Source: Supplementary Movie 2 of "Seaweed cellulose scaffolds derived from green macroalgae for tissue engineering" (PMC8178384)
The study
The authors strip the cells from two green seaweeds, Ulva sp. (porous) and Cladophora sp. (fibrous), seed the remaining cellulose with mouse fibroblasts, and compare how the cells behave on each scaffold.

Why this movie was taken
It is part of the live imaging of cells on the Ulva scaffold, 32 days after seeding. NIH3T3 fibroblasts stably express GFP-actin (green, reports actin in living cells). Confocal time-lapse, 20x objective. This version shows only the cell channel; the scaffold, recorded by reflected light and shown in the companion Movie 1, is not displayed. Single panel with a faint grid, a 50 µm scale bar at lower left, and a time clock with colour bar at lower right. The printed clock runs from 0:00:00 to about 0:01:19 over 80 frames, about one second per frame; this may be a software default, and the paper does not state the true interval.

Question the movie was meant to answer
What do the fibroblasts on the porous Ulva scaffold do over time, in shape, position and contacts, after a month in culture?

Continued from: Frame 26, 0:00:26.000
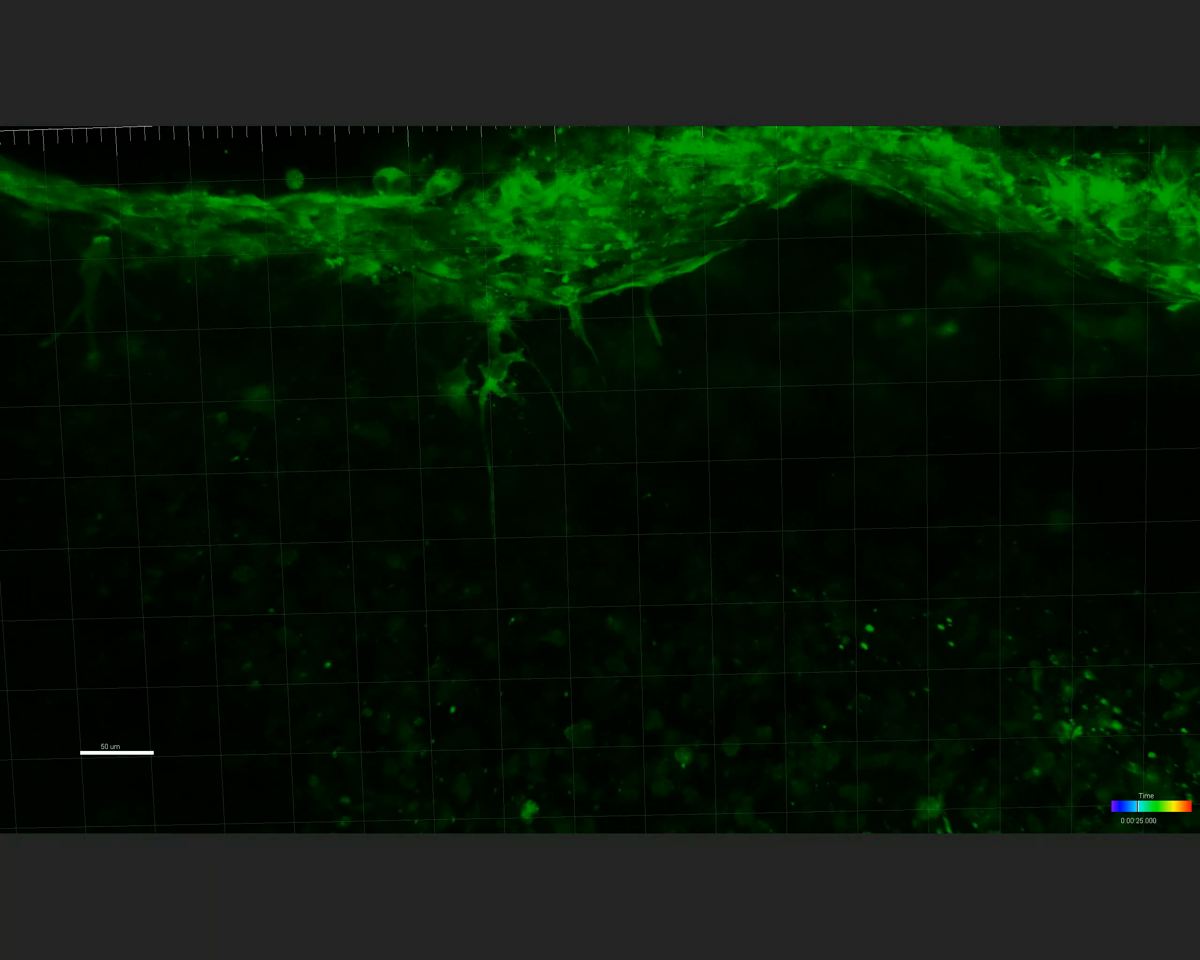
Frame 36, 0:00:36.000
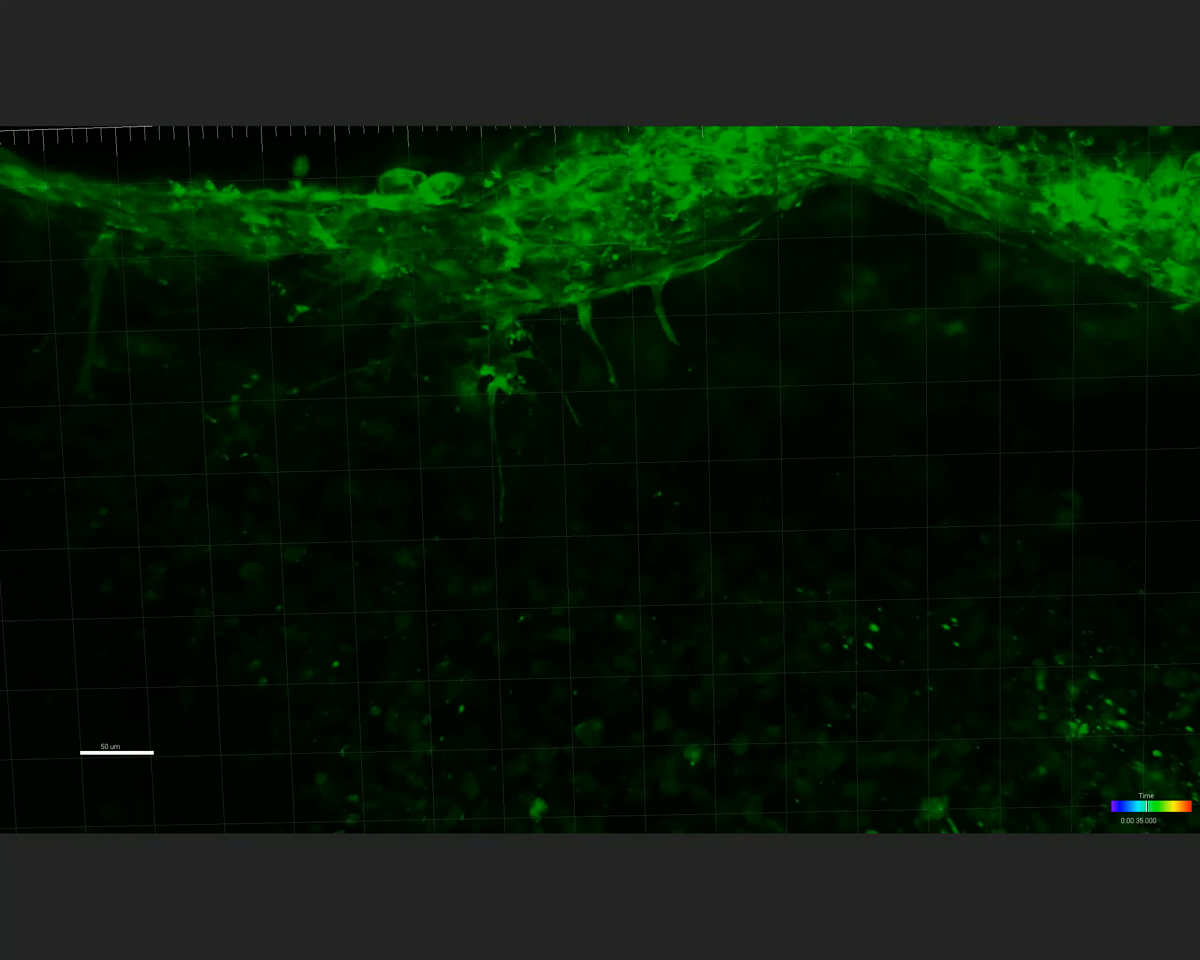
The fibroblast carrying the longest projection is losing its star shape: its arms break into separate actin-bright clumps around a ragged centre, while its dim neighbouring haze persists. Local contraction and blebbing could gather cortical actin this way, so my reading of healthy remodelling in place is now less secure and early death is possible. Its long process holds its length for most of the interval, then shortens by roughly 10-15 µm. The scaffold recorded alongside changes little apart from a small sideways drift, so the process was probably pulled in.

Nearby, a shorter projection from the band thickens and, late in the interval, pushes an actin-bright tip forward by about 15 µm while its base stays attached, as actin-driven protrusion would. The next one becomes thicker and more clearly joined to the margin.

On the outer edge, the two larger rounded cells come into contact and remain distinguishable, so this is not evidence of division. The smaller one alternates between round and irregular outlines, ending lifted off the band beside a small separate piece, probably through blebbing. New bright clumps also scatter along the band, where GFP-actin alone cannot distinguish ruffles from debris. The actin pattern now turns over faster from frame to frame than before, unless the frames are farther apart in time.

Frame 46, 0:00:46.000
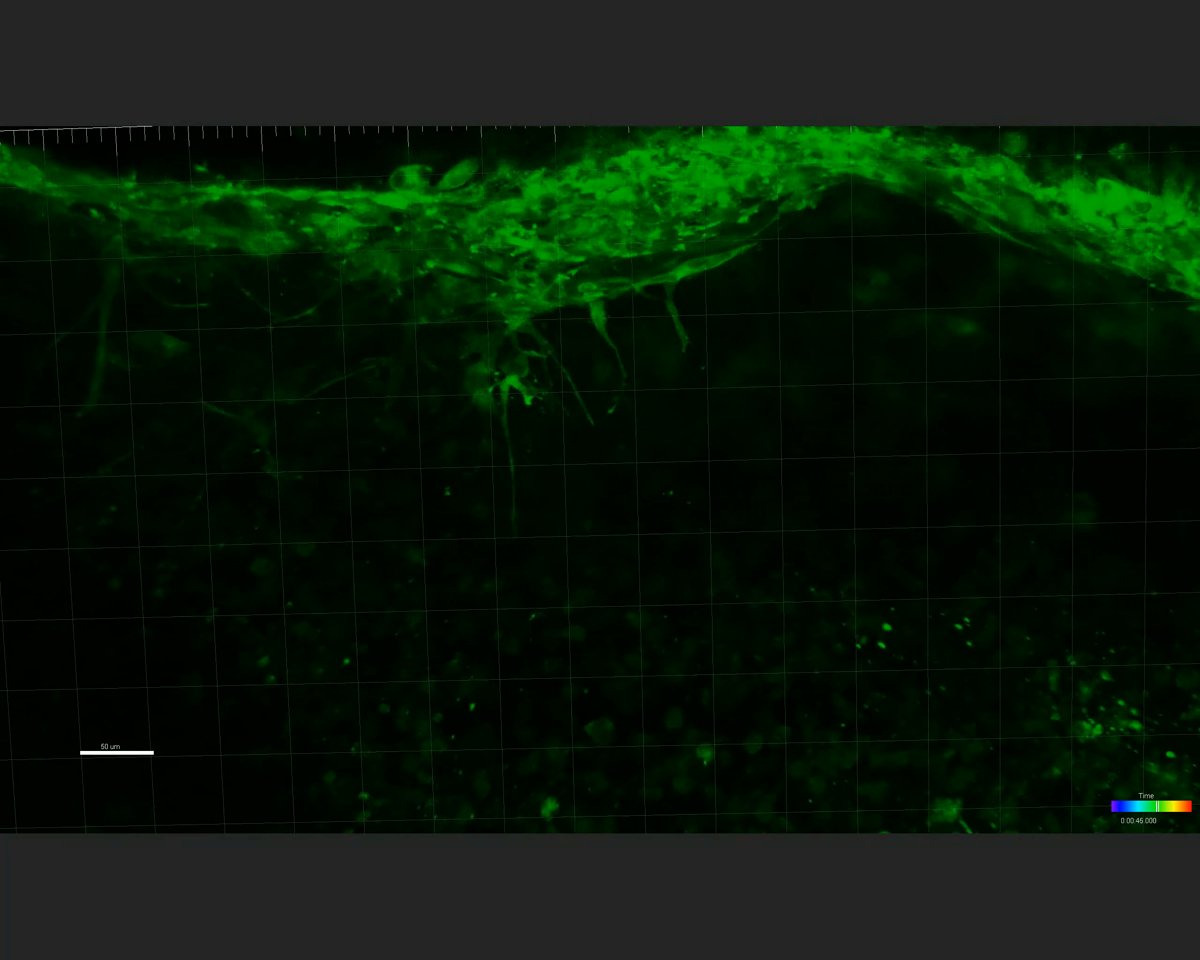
The sparse-zone fibroblasts near the band are linked to it by a fine network of actin-rich processes that is probably growing. Where there were mostly isolated specks, thin curved and branching strands gradually become continuous, and a hazy cell appears beside the far-end projection. The scaffold recorded alongside barely changes texture over the interval, so the strands and the cell more likely grow or move into the section than wait for it to reach them, though a slow shift in depth may help. Some earlier clumps may therefore have been parts of advancing processes, not debris.

The cell with the longest projection keeps bright arms, and its long process regains the roughly 10 µm it had lost, so early death gains no support. The slender process beside it keeps its tip while its link to the band becomes visible.

On the outer edge, the right-hand cell of the touching pair narrows into a tilted oval, possibly by spreading or by turning; neither divides. The smaller cell is lost from view, perhaps released, since it had already lifted off the band. Farther along, the band's outer boundary draws inward, exposing rounded cells and short outward processes, probably through compaction.

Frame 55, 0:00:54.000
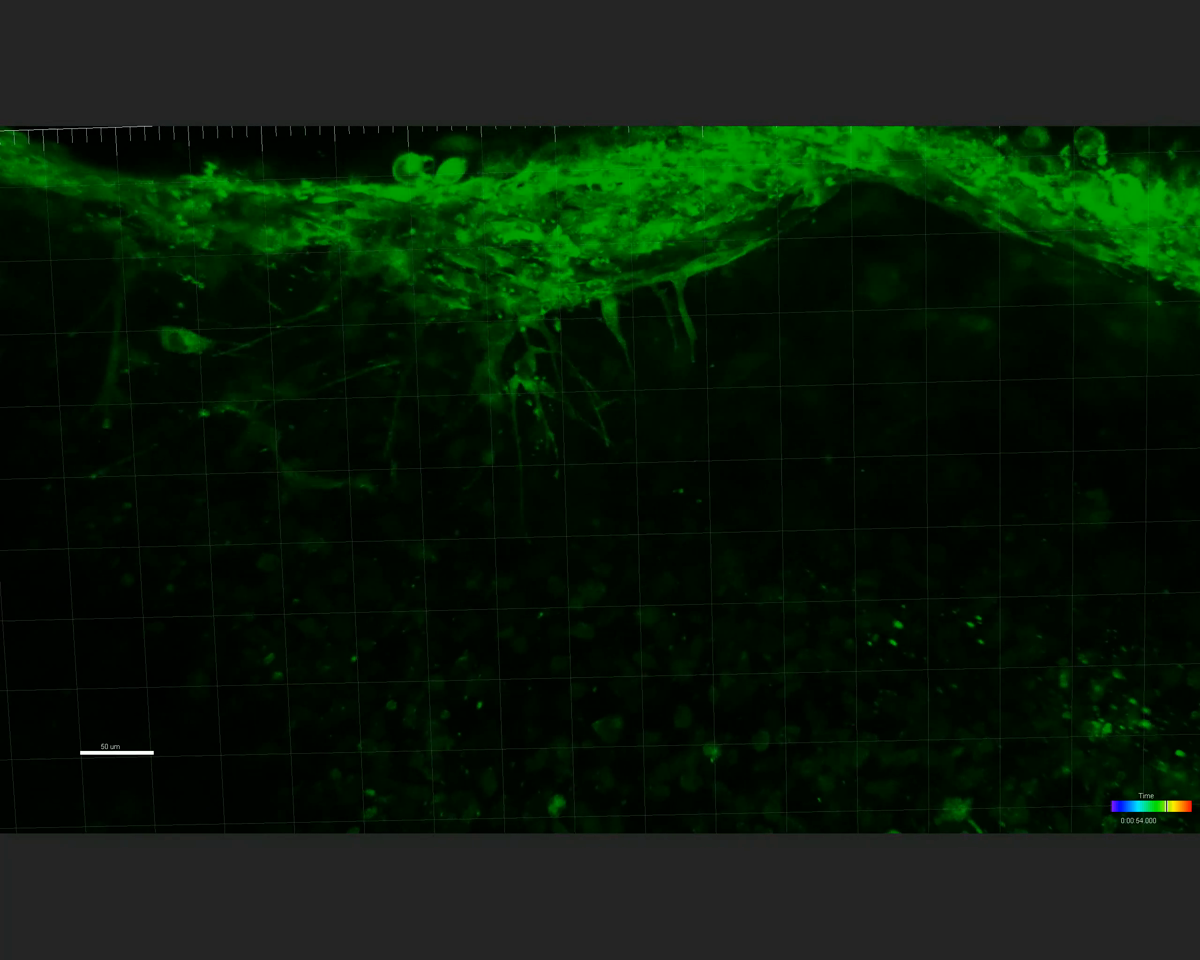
The sparse-zone fibroblasts beside the band are actively extending processes and linking to one another. Deeper strands join into a branched outline, from which a broad arm spreads step by step, about 40 µm over the interval, at times with an actin-bright tip; such gradual advance over a scaffold that barely changes fits protrusion better than a shifting section. The hazy cell by the far-end projection sharpens into a compact body with a nuclear shadow and a fine process directed toward the band, probably by moving up or down into the section.

The cell with the longest projection loses its compact actin-bright centre as several shorter, beaded processes fan out around it. One of them carries an actin-bright tip steadily away from the body by at least 35 µm, so it is being built by protrusion rather than left behind as a retraction fibre. The cell's original long process becomes very faint but keeps roughly its reach, so it is not clearly retracting.

On the outer edge, the narrowed cell of the touching pair becomes plumper again, arguing against lasting spreading; neither divides. Farther along, a rounded cell with small bulges comes into view, possibly blebbing. The fragments shift slightly with the cells, so small displacements are drift, not migration.

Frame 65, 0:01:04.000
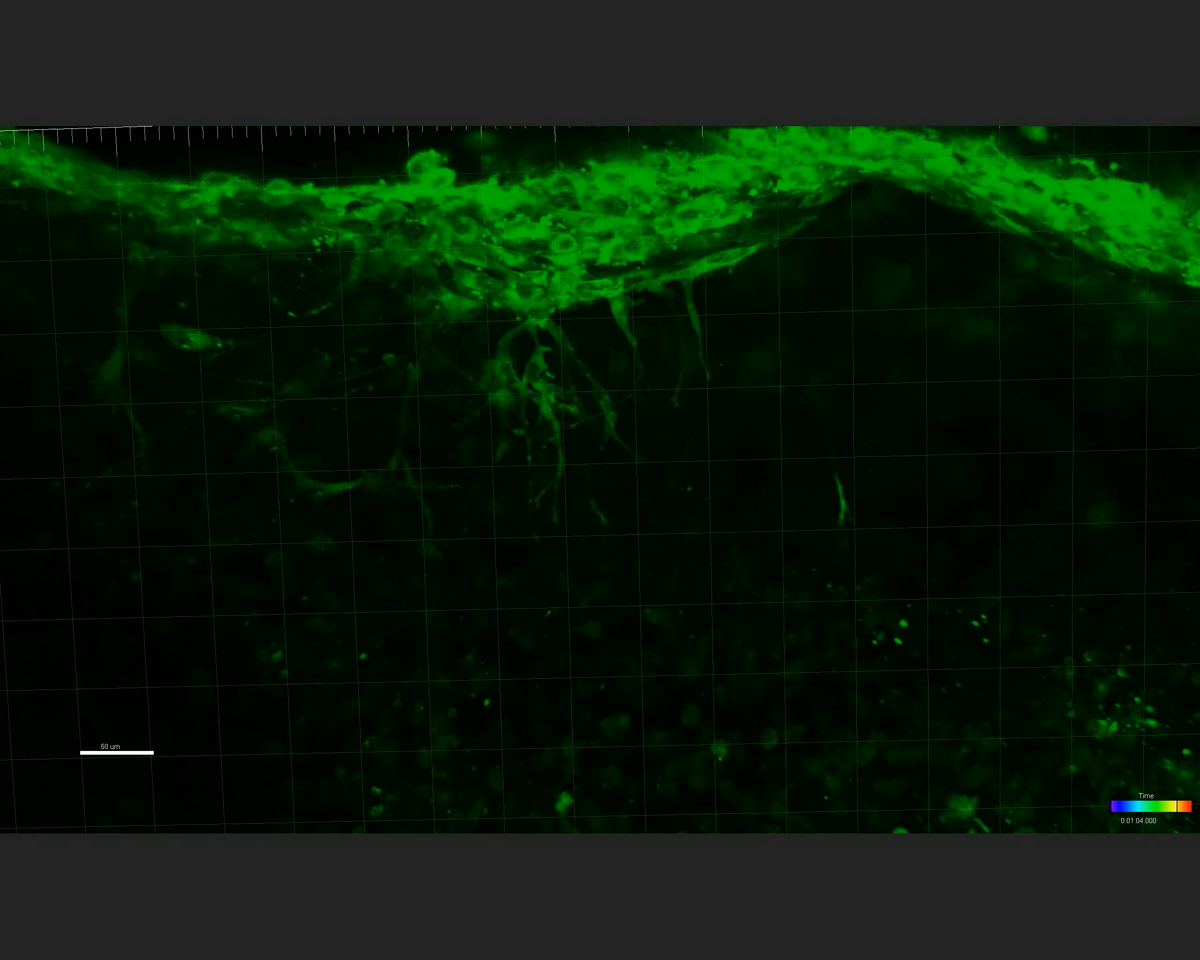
The band's fibroblasts appear to be mostly intact: their clumpy, actin-bright surfaces gradually give way to outlined cells with nuclear shadows. Many of the clumps I left open as debris were therefore probably cortical actin or ruffles. The surfaces may have calmed, or the section may have crept toward the cells' middles, though the scaffold beside the band changes little.

The cell with the longest projection is still attached to the band by arching arms. One beaded process gradually reaches 25-30 µm farther and becomes more continuous, carrying on the advance seen earlier over a nearly unchanged scaffold. This fits actin-driven extension, and argues against retraction fibres left by a shrinking body. An isolated strand in the sparse zone likewise grows from a speck to about 35 µm with no visible body. It is probably the tip of a process pushing into the section from a cell at another depth rather than a new cell.

On the outer edge, the touching pair comes to overlap as one lobed mass, through closer contact or a tilted view; fusion cannot be inferred. The bulging cell becomes irregular, then disappears, its fate unknown.

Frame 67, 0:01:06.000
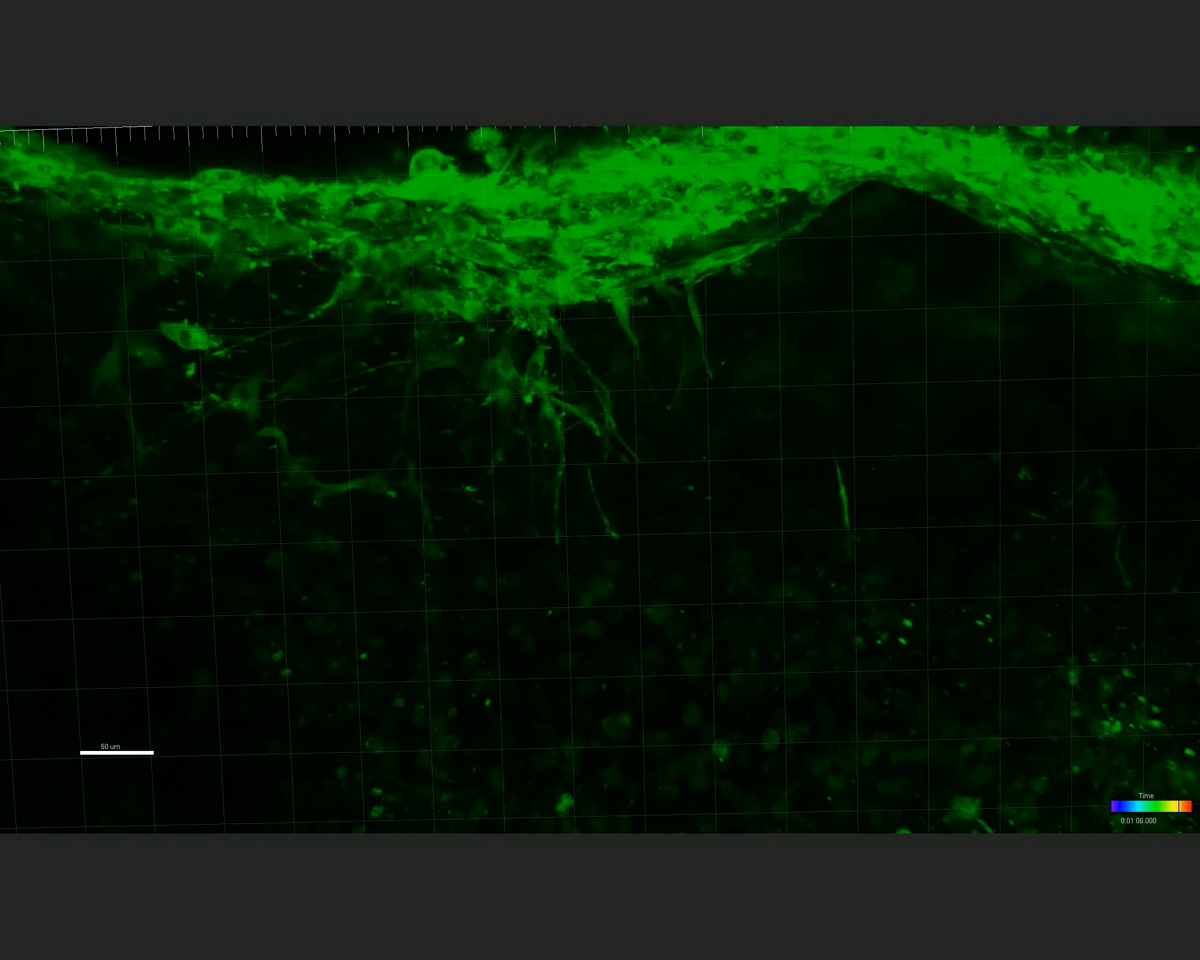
The fibroblasts near the band's far end now appear joined to it by long, straight processes. The compact cell there turns angular, and beaded pieces between it and the margin fill in until a tapered arm from the band lines up with a fine strand near the cell. Straightness suggests tension. Filling in along the whole length could mean that an existing process moved into the section or gained actin.

Protrusion continues elsewhere. Two processes below the star-shaped cell reach roughly 10-15 µm farther, one with a bright tip, extending the steady advance seen before. The isolated strand lengthens at both ends to about 45 µm, and a hazy body with a thin tail emerges farther along. The scaffold recorded alongside keeps its texture, so these gains probably reflect cells extending or moving rather than a new optical plane. So much change in two frames may also mean that more time passed between them. The star-shaped cell's left arch to the band fades, though its other links persist.

The band's outlined cells give way to streaked, overlapping actin, probably elongated cells lying over them. On its outer edge, the lobed pair resolves to one ring-like cell, its partner probably hidden or out of section; neither fusion nor division is shown.

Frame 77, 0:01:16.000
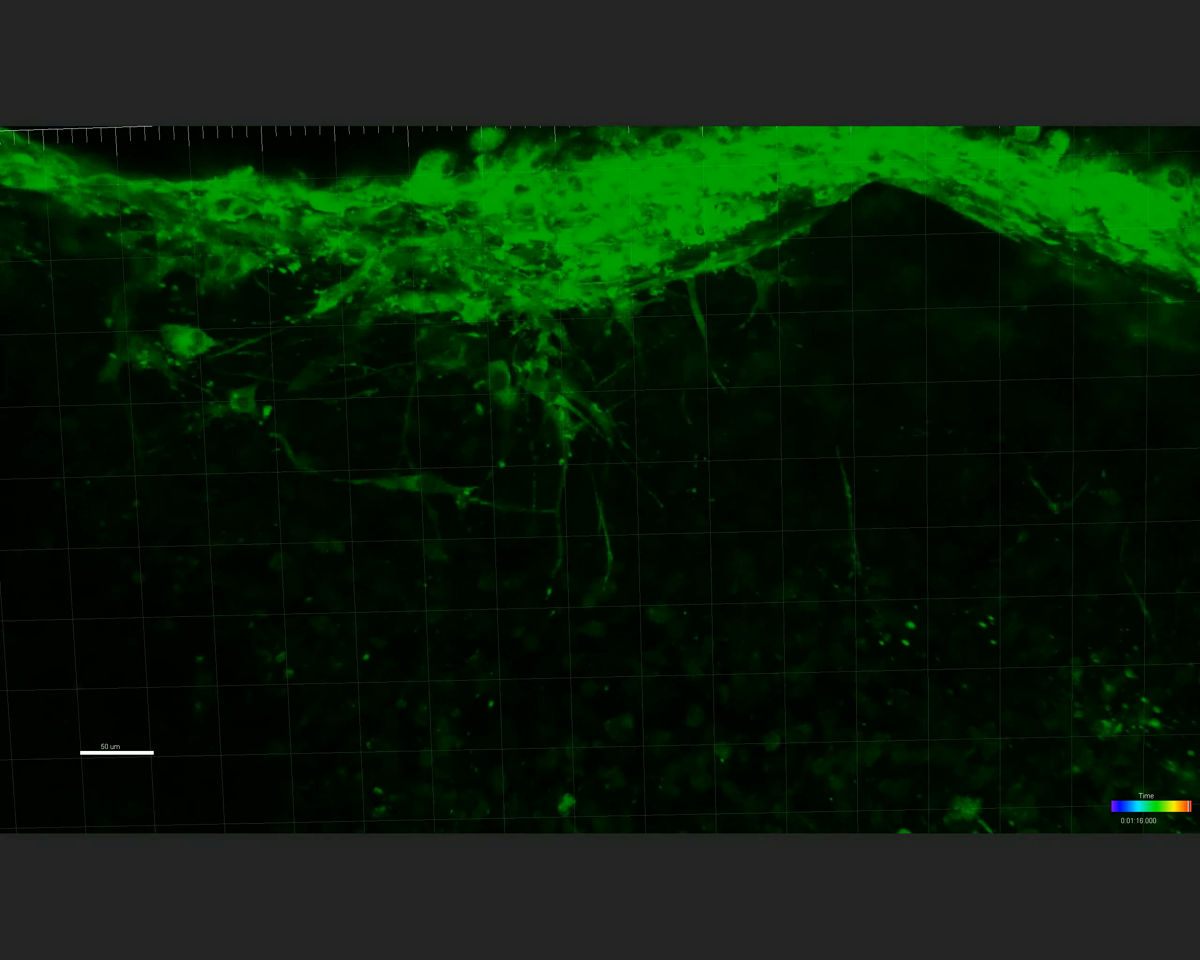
One sparse-zone fibroblast now appears to be migrating. It first takes shape within the branched strand, then its body moves about 40 µm away from its curved tail, almost all of it late in the interval, while the tail stays in place and stretches. A thin process advances ahead step by step until it meets or crosses a long process of the star-shaped cell, and a ragged, actin-rich swelling forms in front of the body. This sequence, with the leading process out first and the body following, fits actin assembly and adhesion at the front with actomyosin drawing the body forward. The scaffold beneath it hardly moves or changes, so neither drift nor a depth change explains it easily.

The star-shaped cell's two long processes and the isolated strand each reach about 35-40 µm farther in the same direction. Over a steady scaffold, growth is the likelier cause; their shared direction may reflect a common cue such as scaffold texture, or tension. A branched cell also appears late on the band's inner margin, probably by moving into the section.

The cells near the band's far end regain compact bodies in place. On the outer edge, the ring-like cell fills in and blends with the band; no division is visible.

